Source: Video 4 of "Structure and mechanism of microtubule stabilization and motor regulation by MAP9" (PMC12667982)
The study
The authors use purified proteins, cryo-EM, simulations and cultured neurons to study how MAP9 binds microtubules and whether it affects microtubule dynamics and motor proteins.

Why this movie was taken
It is part of the single-molecule motility assays, here with dynein. No cells are filmed. DDR is human dynein (a mutant that cannot form the autoinhibited phi conformation) with pig-brain dynactin and the mouse cargo adaptor BicDR1. Dynein carries the LD655 dye, so bright spots report labelled dynein; this is one-colour TIRF imaging, and the microtubules fixed to the glass and the MAPs are not shown in this channel. Three panels, left to right: DDR alone; DDR + 320 nM MAP9-MTBD (the microtubule-binding domain construct, lacking most of the projection domain); DDR + 500 nM full-length MAP9. ATP is present. Exposure 200 ms per frame, 250 frames; the printed clock runs from 00:00 to 00:49 s. Scale bars 10 µm.

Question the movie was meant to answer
How do the number and movement of dynein complexes on microtubules compare without a MAP, with MAP9-MTBD and with full-length MAP9?

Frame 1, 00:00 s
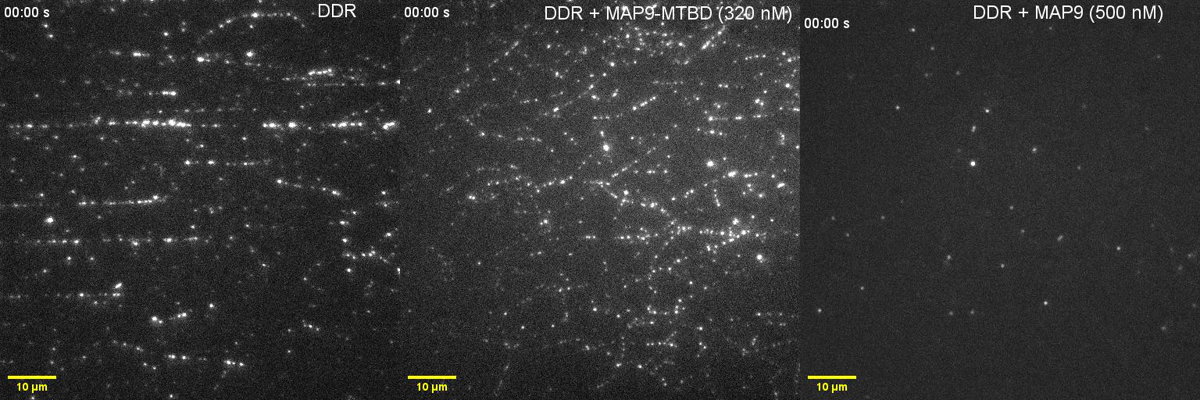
Dynein, dynactin and the adaptor BicDR1 assemble here into the DDR complex, a processive motor. Dynactin and BicDR1 hold dynein's motor domains in a parallel arrangement, often two dyneins per complex, and ATP hydrolysis drives the motor toward the microtubule minus end. The mutation blocking the phi state removes one layer of autoinhibition, so any inhibition by MAP9 probably acts on microtubule binding or stepping. The experiment asks whether MAP9 coating the lattice keeps dynein off or slows it, and whether the microtubule-binding domain is enough or the projection domain is needed.

Without a MAP, dynein already occupies the microtubules densely, its spots strung in rows that trace the unseen filaments. With MAP9-MTBD, dynein still decorates many tracks, including crossing ones, so this construct does not prevent binding. With full-length MAP9, only sparse, scattered dyneins remain, with no clear rows; some may be stuck to the glass. This fits the projection domain hindering access to the lattice, but the MAP concentrations differ (320 versus 500 nM), and microtubule density cannot be checked in this channel. A single frame also cannot separate walking motors from diffusing or stationary ones, so motility remains open.

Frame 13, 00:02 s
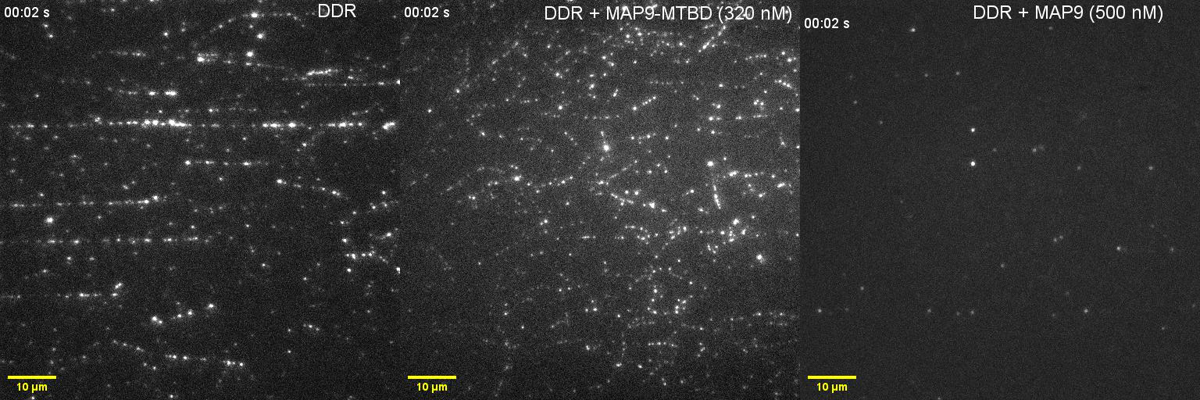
Dynein stays engaged with many microtubules both without a MAP and with MAP9-MTBD. Without a MAP, most spots in the rows hold their places while a few complexes walk steadily past them. Two set off within the first seconds at about 1.5 µm/s, in opposite directions on different microtubules, as expected for minus-end-directed motors on tracks of different polarity. Only a minority of the bound dynein is therefore walking; the rest may be paused, inactive or stuck.

With MAP9-MTBD, most tracks keep their dynein, a few complexes appear to walk, and one short segment changes clearly: a few separate spots become a longer, nearly continuous streak within about two seconds. Motors may be landing or piling up there, or a loosely held filament may be settling toward the glass, deeper into the TIRF illumination; one channel cannot decide.

With full-length MAP9, several dyneins disappear and a few appear, while a handful stay fixed. One creeps about 1 µm in one direction, but no row builds up, suggesting that productive microtubule engagement is rare. The fixed spots could be nonspecifically attached to glass.

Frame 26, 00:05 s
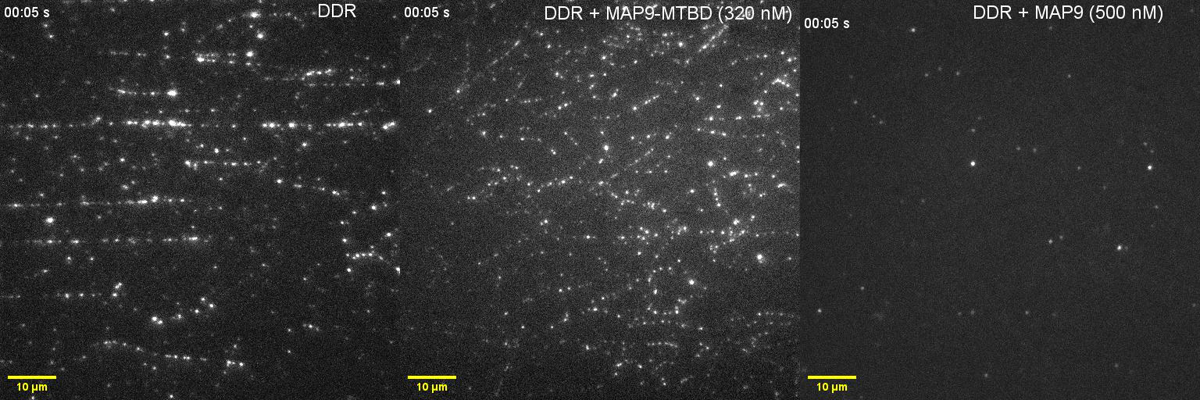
Dynein keeps redistributing along microtubules both without a MAP and with MAP9-MTBD, so neither population is simply frozen on its track. With MAP9-MTBD, the short bright streak breaks back into separate spots along the same line within about a second. That weakens the idea of a filament settling permanently toward the glass; a brief crowd of motors spreading out or releasing fits better, though the filament could have lifted again. Nearby, a few isolated dyneins become a longer row, so new complexes probably land or walk onto that track.

Without a MAP, the main rows persist as walkers pass through them. One complex crosses about 8 µm of the upper of the two long lower rows at roughly 2 µm/s, and the earlier walker on the densest row keeps going at about 1.5 µm/s.

With full-length MAP9, a dynein lands near 3.6 s and moves steadily in one direction, about 1.5 µm by 5 s. That speed and directness fit a processive run, so stepping is not abolished. Elsewhere, one of two bright neighbouring dyneins dims sharply in place while the other persists. In-place dimming suggests dye bleaching or partial loss of a multi-dye complex rather than walking. No dense row forms.

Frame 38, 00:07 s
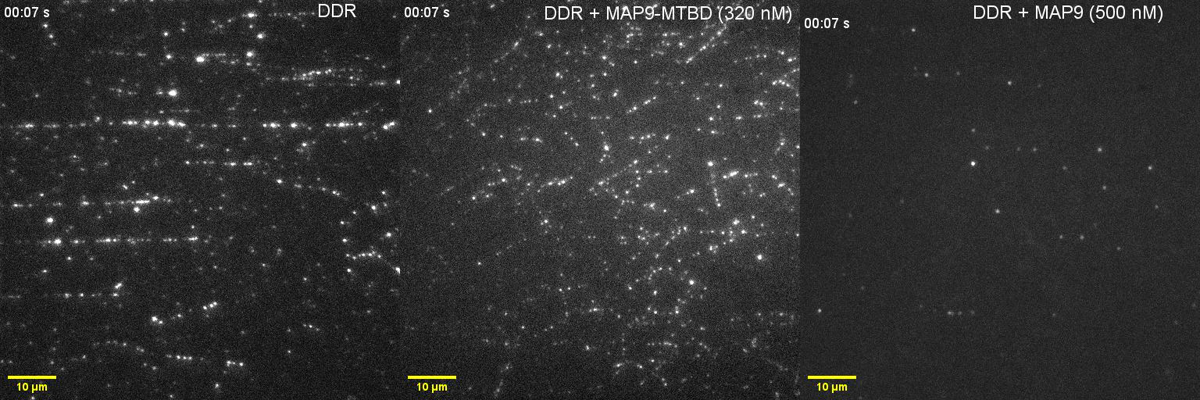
Dynein keeps turning over on its tracks without a MAP, but differently at different sites. On one short microtubule, the dyneins spread along the track thin out, leaving gaps, while a very bright spot at one end persists. Two successive walkers on it have headed toward that bright end, so it probably marks the minus end and motors may be gathering there, although a fixed aggregate would look similar. Beside another track, a bright complex appears abruptly and then stays put, so it has bound or stuck without walking. On a third, a bright spot comes and goes within about half a second, a brief encounter at most.

With MAP9-MTBD, dynein still occupies many straight and crossing microtubules as its spots rearrange, with no sign of progressive loss of tracks.

With full-length MAP9, contacts remain few, and some bright spots last less than a second. The walker that landed near 3.6 s covers about 4 µm in one direction at about 1.2 µm/s before it is lost at 7 s. A few other spots line up in short stretches. Microtubules are therefore present in this chamber, and dynein occasionally reaches and walks on them, which softens the earlier "no row" reading.

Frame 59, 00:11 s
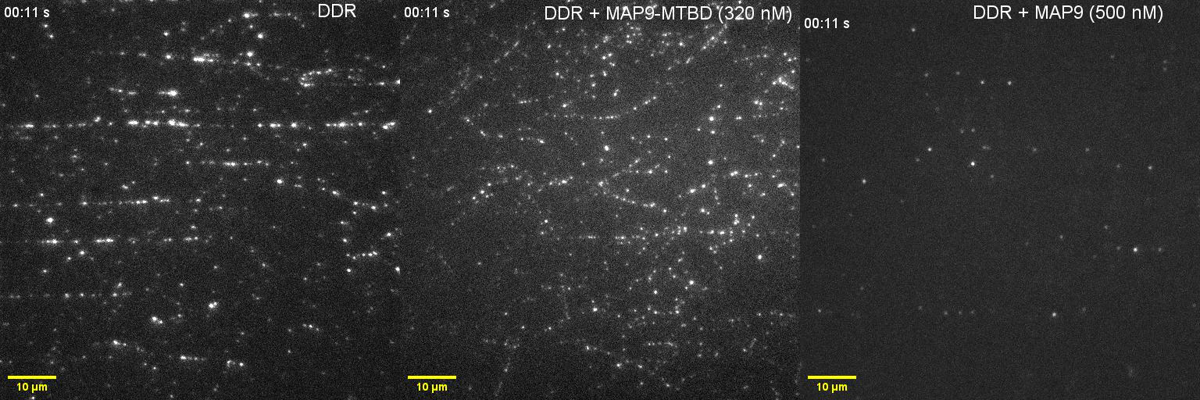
Dynein in the MAP9-MTBD chamber seems to be riding microtubules that are only partly held to the glass. A short row and a neighbouring, separate group of spots stay apart for more than three seconds, then join into one curved row across several micrometres in under a second. Dyneins walking in this movie cover only about 0.5 to 2 µm in a second, too slow to fill such a gap, so a loose filament segment carrying motors probably swung into the TIRF field. Another row, below a bright spot that stays put, bends and partly straightens again, supporting this. My earlier preference for a brief motor crowd over filament movement now looks weaker.

Without a MAP, several tracks lose spots and brightness while the densest row persists; release, stepping off or bleaching could each contribute. One complex has now walked about 15 µm along the densest row, past many dyneins that do not move.

With full-length MAP9, one dynein stays fixed throughout, another flares for about a second, and a few new ones land. One of them walks almost 3 µm in one direction at about 0.6 µm/s. Encounters continue, some with stepping, but dense rows still do not build.

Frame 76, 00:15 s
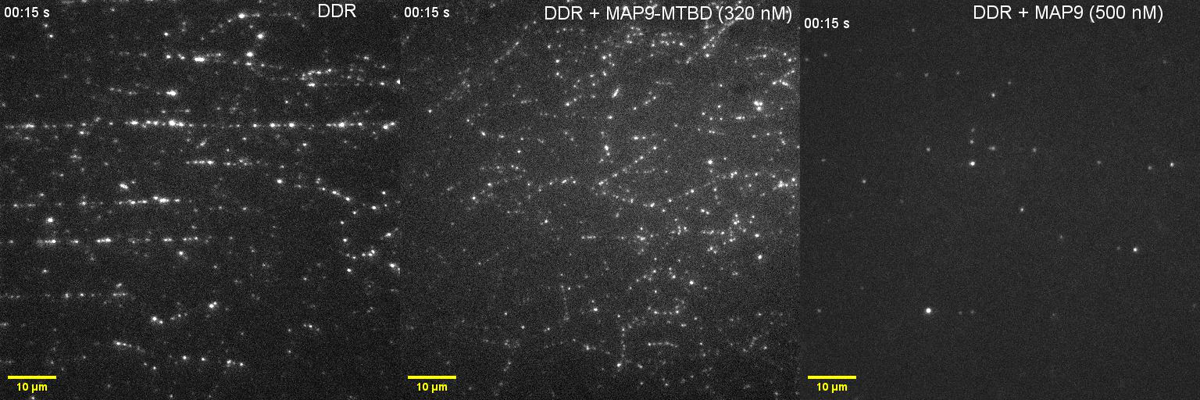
Dynein in the MAP9-MTBD chamber keeps revealing microtubules that are only partly held to the glass. Two converging, dynein-decorated filaments make a wedge that persists. At first the lower arm ends short of a neighbouring rising row; within about three seconds, dyneins bridge the gap and mark one bent, continuous track. The upper arm also becomes a longer, straighter line. Such changes fit loose segments moving into the TIRF field better than walking alone. Elsewhere a few dyneins become a short row within a second or so and remain, through landing or filament settling. The construct therefore still permits dense binding.

Without a MAP, the main dynein rows persist while single complexes walk along them, so occupancy is roughly maintained.

With full-length MAP9, binding stays rare, but one complex that lands near 13.5 s walks steadily, at nearly 2 µm/s, along an oblique line, the clearest run here so far. At the end of the interval a very bright complex appears abruptly in line with faint spots that probably mark a microtubule; it may carry several dyneins or be an aggregate. Two other dyneins hold their positions throughout, consistent with stuck rather than walking motors.

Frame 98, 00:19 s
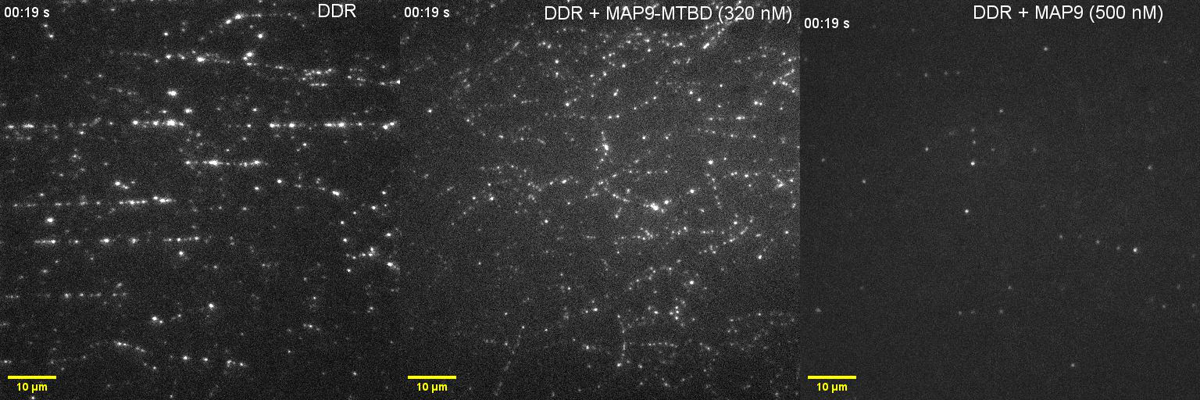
Full-length MAP9 does not block dynein stepping: one bright complex lands near 16 s and walks about 4 µm in one direction by 19 s, with a slower phase on the way. Its average speed is about 1.2 µm/s, like walkers without a MAP. The fast walker on the oblique line goes on to cover about 5 µm in all before it is lost at 16 s. The very bright complex seen earlier never walks. It keeps a constant brightness for about three seconds and is lost within one frame before 18 s, so the whole complex released rather than bleached. Several faint dyneins now line up beside a persistent bright one, so that complex may sit on a microtubule rather than on glass. Access remains rare.

With MAP9-MTBD, the bent track breaks apart: one piece separates and shortens, the wedge's upper arm fades, and the lower arm ends in a bright cluster. Loose filament swinging out of the TIRF field fits, making true continuity of that track doubtful; breakage or motor accumulation remains possible.

Without a MAP, the main rows persist and walkers continue, though the densest develops a wider gap.

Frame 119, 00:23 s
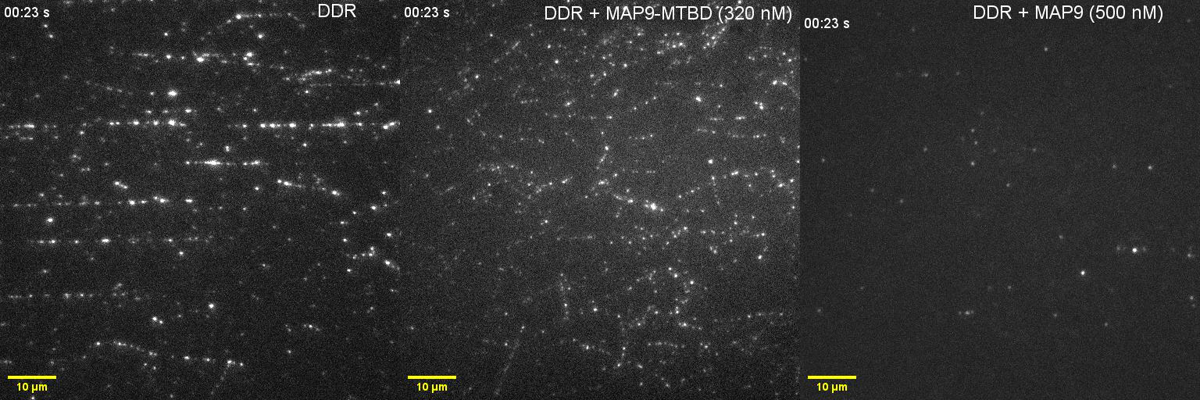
Without a MAP, dynein is repopulating sparsely occupied stretches of microtubule, here mostly by landing. In the gap on the densest row, new complexes bind near 20 and 22 s, behind a slow walker that advances only about 1 µm, so walking alone would not have filled it. Faster walkers pass elsewhere: one sets off along the same row from its far end, and another runs down the upper of the two long lower rows, both at about 1 µm/s or a little more. A short neighbouring track gains a second bright dynein, which stays.

With full-length MAP9, several runs overlap. The complex that landed near 16 s walks on until 23 s, about 8 µm in all at roughly 1 µm/s. Two others move 3 to 4.5 µm in one direction at 1 to 2 µm/s along one line, dimming or vanishing at the end. MAP9 therefore probably limits access more than it abolishes stepping. Another bright complex lands near 20 s and then stays put, while other contacts flare only briefly.

With MAP9-MTBD, dynein still marks many tracks, but the row above the wedge fades as short rows become clearer lower down. Filament movement relative to the TIRF field and motor turnover both remain possible.

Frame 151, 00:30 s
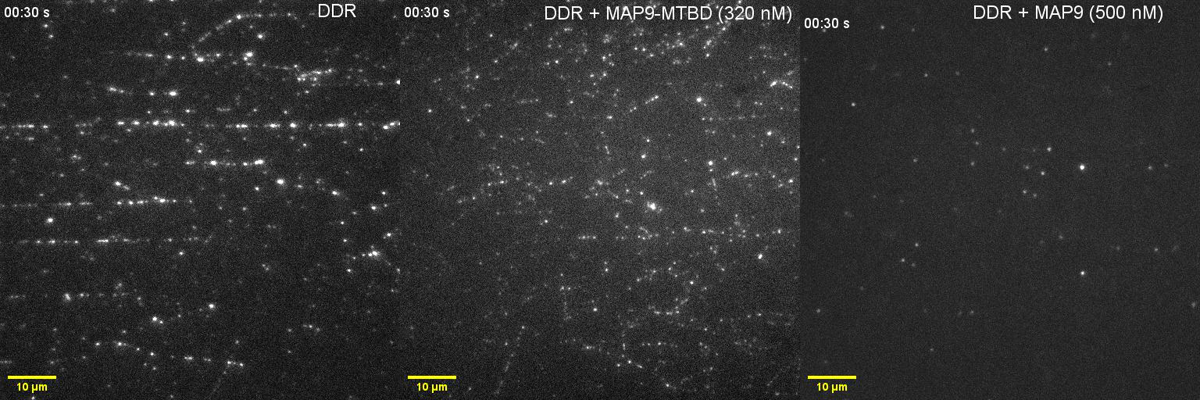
Dynein contacts with full-length MAP9 now range from brief to sustained. One bright complex lands by about 25 s, stays in place for at least three seconds without walking, and is gone by 29 s; another appears at a separate site by 30 s, too far away to be the same motor. Walkers are also present: one covers most of an 8 µm path within two seconds at about 2.5 µm/s, while another creeps along a different line at about 0.4 µm/s and stays bound. Runs seen so far on that line go the same way, as expected of one microtubule's polarity. Still, no dense row forms.

With MAP9-MTBD, dyneins again bridge from the wedge to the neighbouring row near 25 s, the upper arm returns near 26 s, and both then fade. This reversibility argues against breakage and fits loose filaments moving through the TIRF field. The bright cluster outlasts its arm, so it may be stuck to the glass.

Without a MAP, dynein largely refills the densest row's gap, while a lower row thins. Walkers enter the densest row from both ends at about 1.3 µm/s and converge on its bright middle stretch. The row is therefore probably two microtubules whose minus ends meet or overlap there, where dynein would collect.

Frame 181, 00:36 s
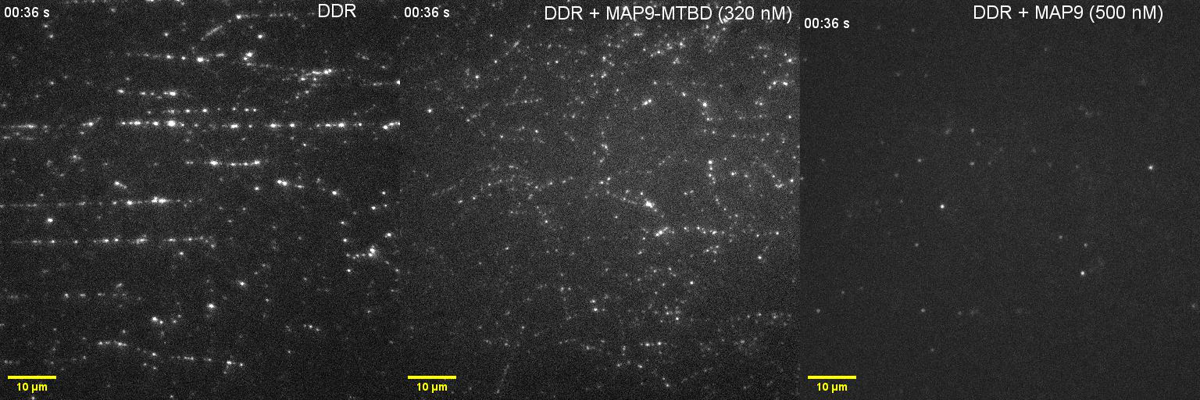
Without a MAP, dynein keeps tracks densely occupied by turnover. The two long lower rows gain more evenly spaced dyneins as walkers move along them, all in the same direction, at about 0.8 to 1.3 µm/s. A sparse new row forms beside the densest one late in the interval, through landing, walking in or both. Replacement is not complete: summed dynein signal is about 15% below its starting level here, and about half of it with MAP9-MTBD. Bleaching or net release therefore matters, and slow losses should not be read as an effect of the MAP.

With MAP9-MTBD, dyneins bridge from the wedge to the neighbouring row again around 32 s. The link then breaks up, and by 36 s the lower arm instead continues past its bright cluster, bending toward the row below, where a new bright spot appears. A loose filament swinging about an anchored point near the cluster would explain this, although a second overlapping filament is possible.

With full-length MAP9, one of the two bright dyneins leaves its site within about a second and another flares near 32 s, while the second stays put throughout, bound or stuck. Two slow walkers keep moving along separate lines at about 0.4 µm/s. Walking motors can thus stay bound for many seconds, and landing still looks limiting.

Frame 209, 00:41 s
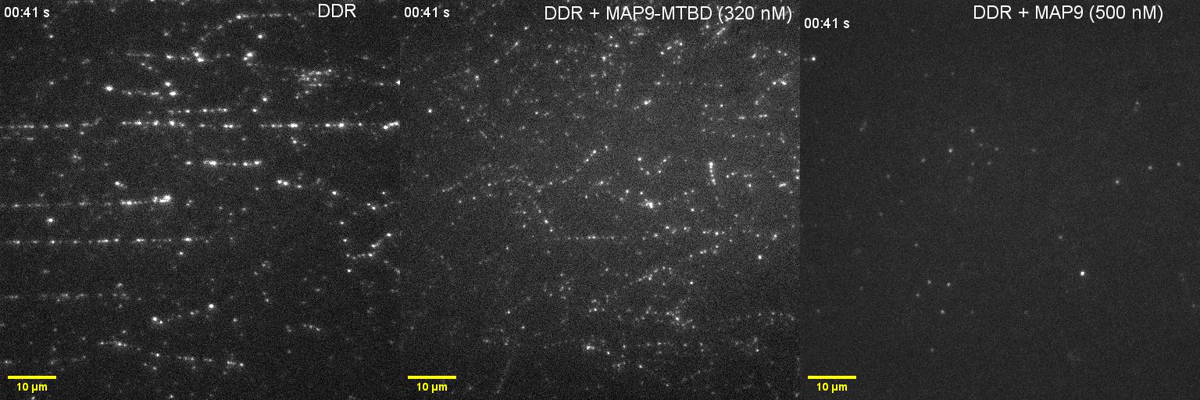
Dynein without a MAP is crowding further at one site on a microtubule. A bright cluster that has sat near the end of the upper long lower row since about 13 s gains another bright complex near 38 s, while a dynein beyond it is lost. Runs on this track lead away from that end, so the cluster lies toward the plus end and a minus-end pile-up is unlikely. A dynein that had walked up to the cluster from beyond it seems to continue on the other side, so it does not fully block the track. A stuck complex or aggregate is the simpler reading.

With MAP9-MTBD, dyneins become clear on a steep path that drops to the row below, on a separate track well to one side of the wedge. The wedge's own lower arm still leads to the bright cluster, so that connection is not lost. Single complexes walk along the long row below at about 1 µm/s, so this chamber supports runs as well as binding.

With full-length MAP9, one bright dynein is lost within a second, others appear briefly near 38 and 40 s, and one remains fixed. A new walker sets off near 37 s at about 0.7 µm/s. Still no dense row forms.

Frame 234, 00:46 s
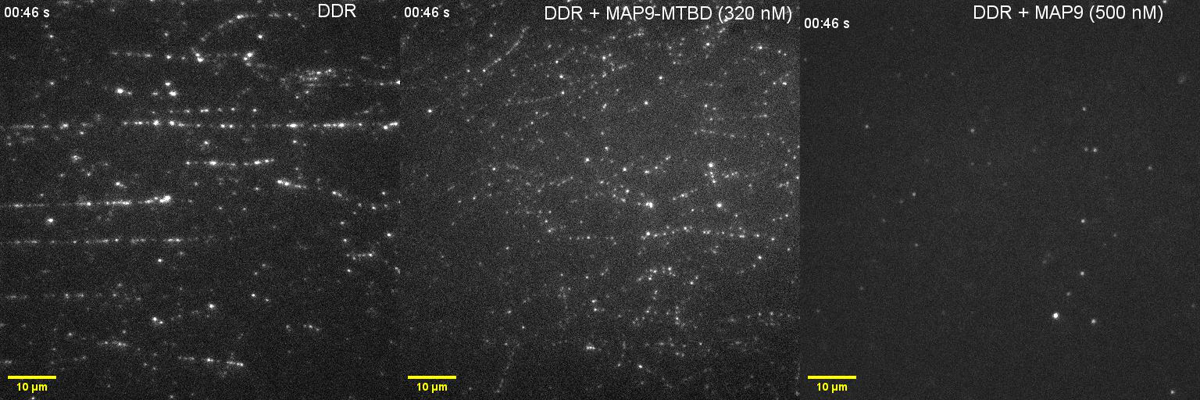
Without a MAP, dynein is spreading along tracks it already occupies, here mainly by landing. On the short track below the densest row, dyneins appear about 3 µm beyond the earlier end near 44 s. Runs on this track go the other way, and one newcomer moves slowly inward, so these motors landed near the plus end rather than walking outward. The crowded cluster stays put while new bright dyneins land abruptly on the near side. Elsewhere, the rising end of an oblique row is lost, showing local release or filament movement.

With MAP9-MTBD, the wedge and the steep path beside it become less distinct, while a long, smoothly curved row emerges elsewhere by 45-46 s. Dynein binding persists as loose filaments probably move through the TIRF field.

With full-length MAP9, the walker from the previous interval continues until about 45 s, covering more than 5 µm at roughly 0.7 µm/s. Other complexes land and stay put, widely spaced. The long-fixed dynein dims in place, probably through bleaching or partial loss of labelled motors. A very bright complex appears abruptly at 46 s, perhaps several dyneins or an aggregate. Contacts occur and some step, but dense rows still do not form.

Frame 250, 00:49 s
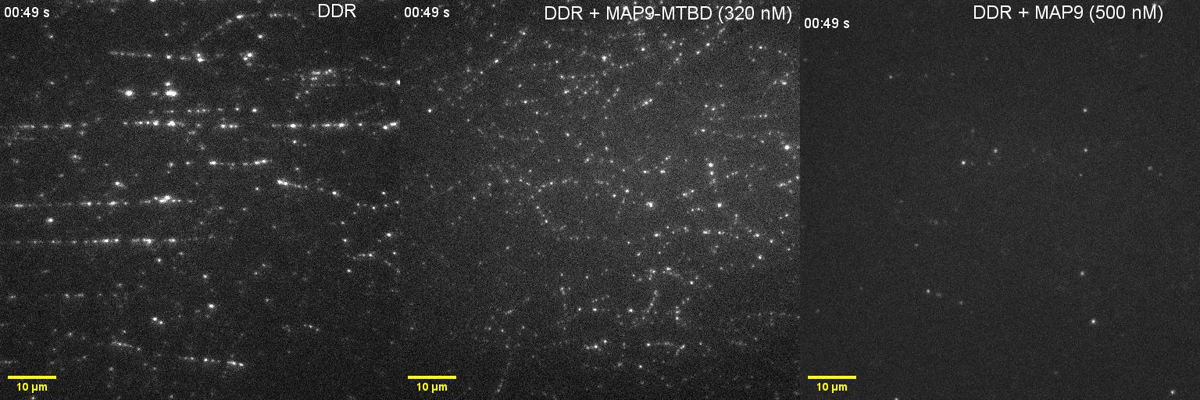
Full-length MAP9 still leaves dynein with mostly brief contacts as the movie ends. The very bright complex from 46 s never walks and is gone about a second later. Another equally bright one appears roughly 37 µm away, too far for a walking motor, and is lost within about a second. Such abrupt losses suggest release of multi-dynein complexes or aggregates. A few dyneins land late and a few hold their places, with no clear new run and no dense row.

Without a MAP, dyneins now mark the track several micrometres beyond the crowded cluster. They appear within about a second, probably by landing or because a loose end settles. The densest row reopens wide gaps while neighbouring motors stay, and single complexes still walk on the lower rows.

With MAP9-MTBD, the long curved row fades and dyneins outline another arc elsewhere, again fitting loose filaments.

Overall, dynein engages tracks densely without a MAP or with MAP9-MTBD and sparsely with full-length MAP9, consistent with the projection domain limiting access, though MAP concentrations differ. Processive runs occur in all three, at a typical speed near 0.8 µm/s, so full-length MAP9 reduces how often dynein binds and walks more clearly than how fast it moves.

